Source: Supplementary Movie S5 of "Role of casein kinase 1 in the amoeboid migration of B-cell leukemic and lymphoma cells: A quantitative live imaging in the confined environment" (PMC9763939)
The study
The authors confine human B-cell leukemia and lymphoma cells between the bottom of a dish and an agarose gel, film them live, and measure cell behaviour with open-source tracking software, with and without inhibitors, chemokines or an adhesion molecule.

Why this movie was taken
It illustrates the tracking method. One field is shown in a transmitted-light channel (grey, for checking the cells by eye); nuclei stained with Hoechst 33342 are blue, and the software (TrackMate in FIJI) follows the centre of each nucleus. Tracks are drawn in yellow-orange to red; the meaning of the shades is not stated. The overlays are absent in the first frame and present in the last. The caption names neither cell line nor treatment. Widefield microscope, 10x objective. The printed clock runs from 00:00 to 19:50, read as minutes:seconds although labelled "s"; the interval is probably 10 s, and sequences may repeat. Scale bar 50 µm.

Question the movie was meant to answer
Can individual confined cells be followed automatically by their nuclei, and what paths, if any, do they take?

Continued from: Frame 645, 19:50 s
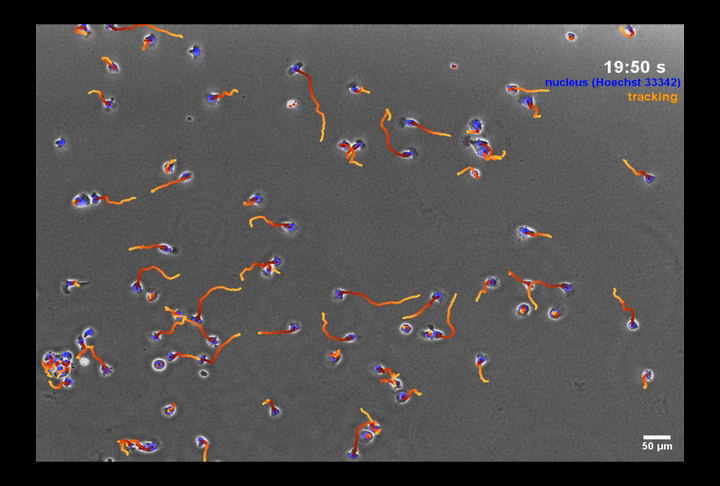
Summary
Confined MEC-1 leukemic B cells crawl by coupling shape change to traction: probably actin protrusion or blebbing at the front and myosin contraction at the rear, though neither is visible. Outlines remodel within 10 s, and by 02:40 some cells have advanced about 40 µm, at roughly 16 µm/min, with a ragged sheet ahead and a narrow point behind. Hoechst, shown from 06:40, locates nuclei in the thick cell bodies. In many motile cells the nucleus travels ahead of a trailing point (09:00–10:10), consistent with the front and uropod of migrating T cells (PMC2808253).

Polarity is persistent but reversible. Cells round up, pause and repolarise; one reverses from about 15:20, then runs steadily by 17:50. Others turn without stopping. Contacts form, swivel and break throughout: one pair left of centre parts by 11:20, and a tail is withdrawn by 11:50, whereas other contacts halt cells. From 13:20 to 19:50, paths record runs at up to about 28 µm/min alongside nearly stationary cells. Headings differ and immobile bodies stay put, so stage drift cannot explain the movement. One immobile, smooth round cell is probably in metaphase rather than inactive.

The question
Yes, many individual confined cells can be followed automatically by their nuclei. At 13:20 the software marks separate nuclei, even within the left cluster; by 19:50 most cells have paths. These range from stubs to smooth arcs, sharp turns and a hairpin, the longest nearly 150 µm. They show persistent wandering with no common direction: the headings of 47 nuclei displaced by more than 20 µm almost cancel out.

The movie answers clearly for well-spaced cells, but partly overall. Tracking covers only the last six and a half minutes, one entering cell has no path, and crowded paths overlap, so identities there are uncertain. No manual comparison measures accuracy, and casein kinase 1's effect cannot be judged without a stated treatment.

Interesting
First, cells can protrude or contract without moving the nucleus: a long lobe is withdrawn between 07:30 and 07:50, and the broad fan hardly travels. Traction may limit motility more than protrusion. The uncoupling is clear, its cause uncertain; image actin and myosin while varying surface adhesion or gel stiffness.

Second, cells turn in two ways: by steering on the move (17:50–19:50), or by drawing in the front and reversing (15:00–15:40). Shifting an existing front may differ from converting it into a rear. The paths are clear, but the hairpin is one cell; test with live actin, myosin and Rho-GTPase reporters over many turns.

Third, contact has mixed outcomes: the head-on pair seen at 15:50 remains joined at 17:50, while another cell leaves the bottom group by 19:50. Adhesion strength or each cell's polarity may decide. Whether contact itself pauses cells is uncertain, since isolated cells also pause; compare stopping rates with and without contact, then block adhesion molecules.

Fourth, the smooth round cell carries a bar of DNA that rocks through tens of degrees between 03:20 and 13:10, without dividing by 19:50. It is probably a metaphase cell that has stopped migrating. Confinement can hinder spindle assembly elsewhere (PMC7423972), but one cell cannot show a delay; time mitoses with and without the gel.

